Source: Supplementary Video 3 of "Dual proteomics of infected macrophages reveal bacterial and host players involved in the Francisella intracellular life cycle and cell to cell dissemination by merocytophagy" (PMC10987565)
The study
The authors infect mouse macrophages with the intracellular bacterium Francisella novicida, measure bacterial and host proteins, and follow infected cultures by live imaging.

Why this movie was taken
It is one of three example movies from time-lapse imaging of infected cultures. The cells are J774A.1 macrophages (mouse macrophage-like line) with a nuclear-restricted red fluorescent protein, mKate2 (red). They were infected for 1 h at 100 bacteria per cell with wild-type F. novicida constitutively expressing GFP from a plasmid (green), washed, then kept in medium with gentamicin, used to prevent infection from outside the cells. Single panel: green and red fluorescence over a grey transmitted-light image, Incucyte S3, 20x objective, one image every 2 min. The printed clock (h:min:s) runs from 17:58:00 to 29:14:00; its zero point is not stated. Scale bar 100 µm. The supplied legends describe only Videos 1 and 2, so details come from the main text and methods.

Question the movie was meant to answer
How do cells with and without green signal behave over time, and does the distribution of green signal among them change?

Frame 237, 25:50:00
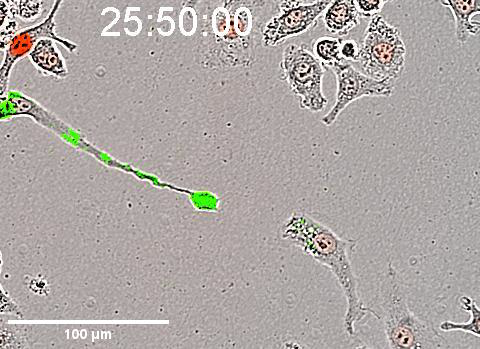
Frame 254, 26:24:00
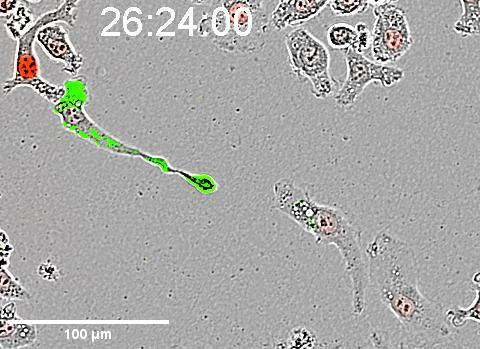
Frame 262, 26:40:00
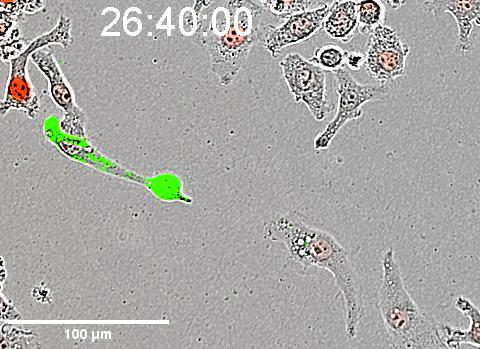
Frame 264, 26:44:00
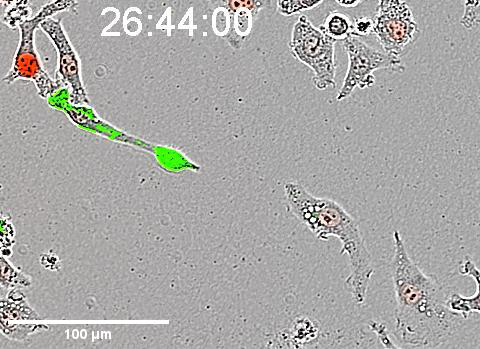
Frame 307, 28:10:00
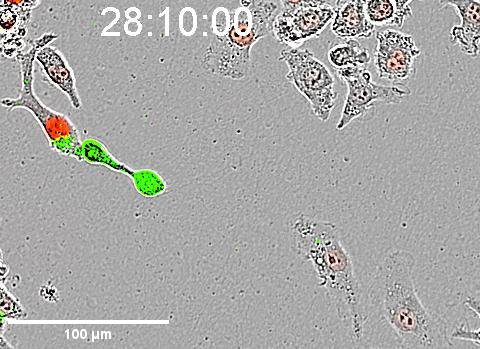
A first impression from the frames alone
The same living donor appears to seed a second macrophage, so one infected cell serves several recipients in series. Frames: from about 26:52 GFP reaches the mKate2-bright nucleus through overlapping fronts. By 27:16 a separate patch sits on the recipient side of a mostly GFP-free, ruffled junction, and it persists to 28:10 while the donor keeps its outline. This comes about 3.5 h after the first transfer, and from the front rather than the tail. Inference: a motile donor may act as a repeated source before it dies, which would change estimates of spread per infected cell. The membranes overlap, so this case is less secure than the first.

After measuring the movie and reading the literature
One infected macrophage probably seeds two others
One crawling macrophage full of green Francisella left bacteria in one neighbour and, about three and a half hours later, most likely in a second while still intact, a serial behaviour already described from films published in 2016.

The limits come first. This is one donor in one widefield film. The donor and second recipient never part fully, and depth cannot be tested. A co-movement test did not decide which cell holds the patch.

A macrophage packed with GFP-expressing F. novicida crawls across the field. A tail-side contact leaves a patch in a first neighbour, which separates completely by about 23:40. The same donor can be followed to a group at the upper left, where it meets a macrophage with a bright mKate2 nucleus.

That macrophage had 0-6 green pixels around its nucleus in the listed earlier frames. The count was 0 at frame 266 and 113 at frame 270, as the fronts overlapped. At 27:16 the green splits into a recipient-side piece and a donor piece, with green-free ruffles between them. The junction split is present in 21 of the 28 frames from 280 to 307, and in none from 266 to 279. The first reader was thus right about the patch, but the gap is intermittent and closes again for most of frames 316-333.

Near the end the recipient's red protein spills from its nucleus. Red in the patch core rises from 66-73 to 108-124, while the touching donor stays at 63-74. This fits a patch inside the recipient, though a fragment lying over it could look the same. A third, pale macrophage touches the same front and leaves without visible green. So 2 of the 3 neighbours seen in close contact acquired green, one of them less securely.

I put entry into the second recipient at about 0.80. Active biting, viability, and any change in spread per infected cell are untested. In the paper's other films, transfer from an intact donor occurs in 2 of 2, but serial transfer from an intact moving donor in 0 of 2.

The source paper describes moving donors and one or multiple neighbours, but the text, Fig. 4, Fig. 5 and legends I read do not single out this second event. Steele and colleagues in 2016 already described a J774 macrophage that visits neighbours, infects them and moves away, with first and second transfers marked. Little is left as new: a front event after a tail event, and a recipient that seems to lose nuclear integrity about two hours later, one case each. The finding is probably real but already known in kind. Confocal sections with two membrane dyes, counting recipients per donor, would settle it.

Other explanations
1. Donor fragment or process above or below the recipient, not inside it (about 0.15). For: overlap from 268, re-merging, co-movement inconclusive. Against: green-free, ruffled gap at 280-286 and selective red rise. The red rise cannot exclude a piece simply overlapping the leaking cell.
2. Uptake of extracellular bacteria or debris (about 0.03). For: scattered green specks and an earlier lysis at the left edge. Against: one mass appearing at the contact; gentamicin in the medium.
3. Recipient already infected (about 0.01). Against: 0-6 px before contact, then 113 px at frame 270, too fast for growth (inference).
4. Splice, focus or display effect (about 0.01). Against: continuous frames; jitter moves the whole field.

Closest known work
PMC4786427 (Steele 2016; text and legends opened in part; its videos not viewed). Same: J774 cells, GFP F. tularensis, live imaging; an infected macrophage migrates to neighbours, infects those macrophages and moves away; first and second transfer events are marked; donor and recipient typically stay motile. Differs: LVS rather than F. novicida. Left as new: only a tail event followed by a front event in one F. novicida donor, and possible early recipient death, one case each.
PMC4786409 (opened): commentary on the same result.
PMC6499538 (opened in part; abstract): double-membrane compartment after transfer, not donor re-use.
PMC12043706 (opened in part): Syk and integrin mechanism; cites the source paper on bacteria concentrated at the contact.

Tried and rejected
Largest-component gap test in a check: invalid, since the tail lobe was the largest component; replaced by checks. Co-movement test: inconclusive. In a check three frames were mis-split inside the donor and were removed for a check. Pale-cell green count: 0 px where found, but the mask was not checked on a known positive, so I rely on the images. Patch growth: not interpreted (saturation, merging). Searches for serial donors and recipient death: nothing closer than Steele 2016.

